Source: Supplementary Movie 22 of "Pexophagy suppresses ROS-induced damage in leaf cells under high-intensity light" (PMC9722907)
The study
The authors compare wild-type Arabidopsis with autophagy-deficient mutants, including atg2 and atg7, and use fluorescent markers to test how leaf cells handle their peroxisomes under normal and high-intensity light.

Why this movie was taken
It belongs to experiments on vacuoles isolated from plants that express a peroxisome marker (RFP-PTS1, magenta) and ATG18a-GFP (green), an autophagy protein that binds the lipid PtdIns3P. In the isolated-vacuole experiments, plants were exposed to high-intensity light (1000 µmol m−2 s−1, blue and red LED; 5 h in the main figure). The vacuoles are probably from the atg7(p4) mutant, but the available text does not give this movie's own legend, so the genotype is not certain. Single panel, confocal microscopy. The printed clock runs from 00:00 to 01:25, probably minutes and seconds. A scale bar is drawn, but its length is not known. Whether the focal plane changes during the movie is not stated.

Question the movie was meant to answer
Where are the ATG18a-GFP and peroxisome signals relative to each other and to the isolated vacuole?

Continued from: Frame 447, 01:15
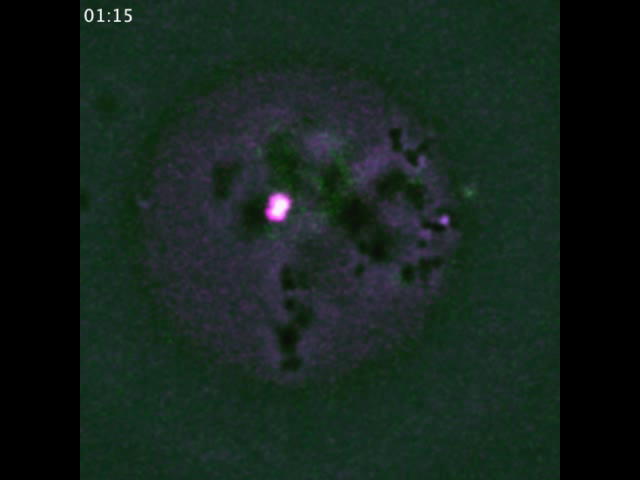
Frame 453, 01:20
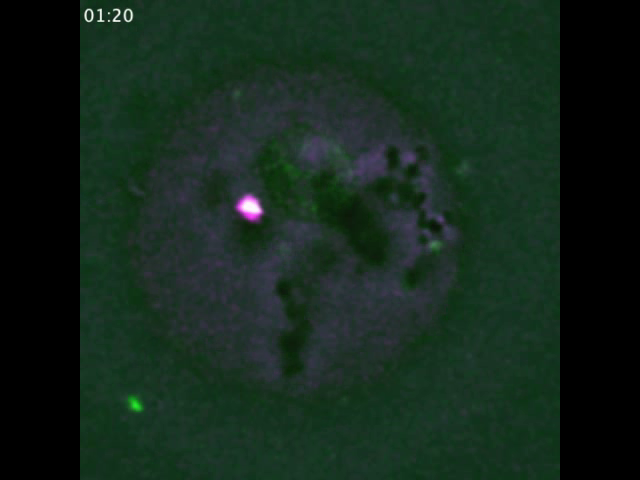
The double-marked body is probably loose within the vacuole. It moves away from the centre by about one-eleventh of the vacuole's width, while the dark chain and the cluster near the rim shift much less and in other directions. Slight widening of the haze disc and blurring of the dark chain suggest a somewhat deeper section, yet both markers stay intense in the body, so it spans some depth or moved with the plane. Its two lobes now look like one angular mass, with an off-centre overlap and an RFP-only margin; a tumbling peroxisome cluster, or another section through it, could give this.

Outside the vacuole, a bright ATG18a body appears without detectable RFP-PTS1, probably membrane debris that drifted in or came into focus. It argues against GFP leaking into the RFP channel. The RFP-only bodies test the opposite leak only if they carry RFP rather than chlorophyll, so real overlap is supported but not secured. Broad autofluorescence also remains possible: chloroplast autofluorescence can extend into the green range and increase there after illumination, as shown in Marchantia (PMC4814121). An ATG18a spot beside the dark granules near the rim again lacks strong RFP.

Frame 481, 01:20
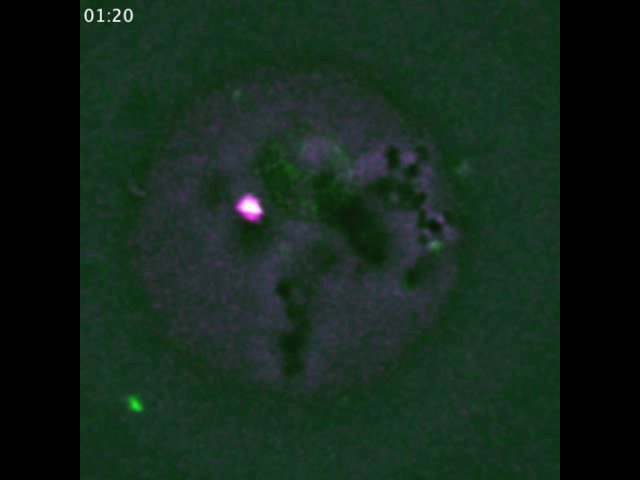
The vacuole and its contents show no visible change, and the clock still reads 01:20. Apart from slight differences in fine grain, this is probably the same recorded image, so it cannot show whether the double-marked body has stopped moving or whether the ATG18a body outside is free.

The plane does add something about the broad dark areas, which I treated mainly as shadows. The one nearest the double-marked body contains a fine, faint ATG18a network where the lumenal RFP-channel haze is reduced. Shadowing alone would not create such a network, so ATG18a-bearing membrane may lie there, perhaps in a pocket of cytoplasm indenting the tonoplast, although light from surface meshwork above could contribute. The double-marked body sits beside this area, about one-third of the vacuole's width from the nearest rim, with haze around most of it. A lumenal position remains likely, but without a tonoplast marker an infolding cannot be excluded.

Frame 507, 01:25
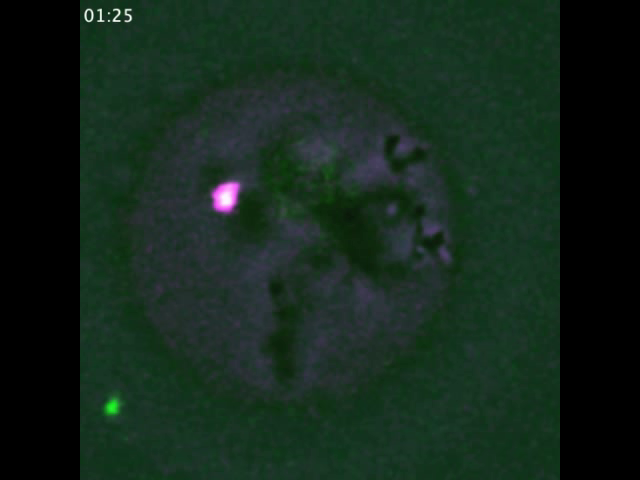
The double-marked body continues toward the nearest rim of the vacuole, moving another one-twelfth or so of its width, while the dark chain moves much less and the granules near the far rim shift another way. The last two steps are similar in size and direction, but two steps cannot separate internal flow from random movement, and if this is the body seen at 00:55, it had earlier moved back toward the centre. If the bar is 10 µm, each step is about 2.5 µm in five seconds, close to what I estimate for free Brownian movement of a body this size in watery sap. A loose body in the lumen would therefore suffice. The ATG18a-only debris outside moves a similar way, so shared sample drift may contribute, though the vacuole's outline moves less. The dark area once below the body now lies on its inner side, so the two are probably not attached.

RFP-PTS1 occupies a larger area around a smaller overlap, probably because the body has turned or is cut at another depth; ATG18a release cannot be excluded. The rim granules change shape and their ATG18a spot disappears, again fitting a focal change, while the faint central network persists.

By the end, both markers probably share one loose lumenal body, while other ATG18a lies near the surface or outside. Delivery itself was not seen, and without a tonoplast marker enclosure is unproven.

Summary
Plant vacuoles are acidic, hydrolase-rich compartments that degrade peroxisomes delivered by autophagy. ATG18a can gather on PtdIns3P-bearing membrane, while RFP-PTS1 reports peroxisome matrix. At 00:00 an ATG18a meshwork partly overlaps RFP near one cap of the vacuole, beside a large RFP-rich body. From 00:10 to 00:40 a lumenal RFP-channel haze widens to near full width as the meshwork fades, so the focal plane probably went deeper. A compact body carrying both signals appears well inside the rim at 00:35, 00:50 and 00:55, though it may not be the same body each time. From 01:00 to 01:10 the surface material returns, then the haze disappears near the cap's top. The haze, now about half as bright at the same section width, and a double-marked body are back at 01:15, and by 01:25 that body has wandered toward the nearest rim. Most change is therefore probably focus, movement of loose material and bleaching; neither delivery nor degradation was visible.

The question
The movie answers it partly. ATG18a and RFP-PTS1 overlap in parts of the cap meshwork (00:00, 01:00) and in a compact body well inside the vacuole's outline (00:35, 00:50, 01:15–01:25). ATG18a-only material (01:20–01:25) argues against GFP leaking into the RFP channel. The bodies bright only in the RFP channel (01:10) argue against the opposite leak only if they carry RFP; at about 0.4 of the scale bar they may be chloroplasts or fragments. Some overlap is probably real but is not secured. The deep body is probably lumenal, because haze surrounds much of it far from the rim. The meshwork is probably at or near the surface, and ATG18a forms no continuous ring at the vacuole's edge. Without a tonoplast marker or stated focus, enclosure is unproven, and saturation or autofluorescence could exaggerate the overlap.

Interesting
First, the double-marked body keeps a strong GFP-channel signal in a compartment that should be acidic, where most fluorescent proteins dim (PMC6508812). It may be freshly delivered, membrane-shielded, in a de-acidified vacuole or behind an infolded tonoplast. Autofluorescence is also possible, since chloroplast emission can reach the green range (PMC4814121, in Marchantia). Confidence is low to moderate. A pH dye, a tonoplast marker, concanamycin A and unlabelled control vacuoles would help separate these.

Second, ATG18a forms a meshwork around unlabelled bodies near the cap (00:00, 01:00–01:05), often without RFP. It may mark cytoplasmic membrane stuck to the vacuole, or sites handling other cargo. The pattern is clear but its meaning is uncertain. A PtdIns3P-binding mutant of ATG18a, plus chloroplast and ER markers, would test this.

Third, the RFP-channel haze fills the lumen and fades steadily, as a bleaching fluorophore would. The study's other isolated vacuoles differ widely: almost none has haze in Supplementary Movie 19, whereas the lumen is nearly saturated and then fades in Movies 18 and 21. It could be RFP left from degraded peroxisomes, or vacuolar autofluorescence that varies between vacuoles. I am fairly sure it is lumenal, but not of its source, and the genotypes of those vacuoles are not known to me. Vacuoles lacking RFP-PTS1, spectral imaging and immunoblots for free RFP would distinguish them.

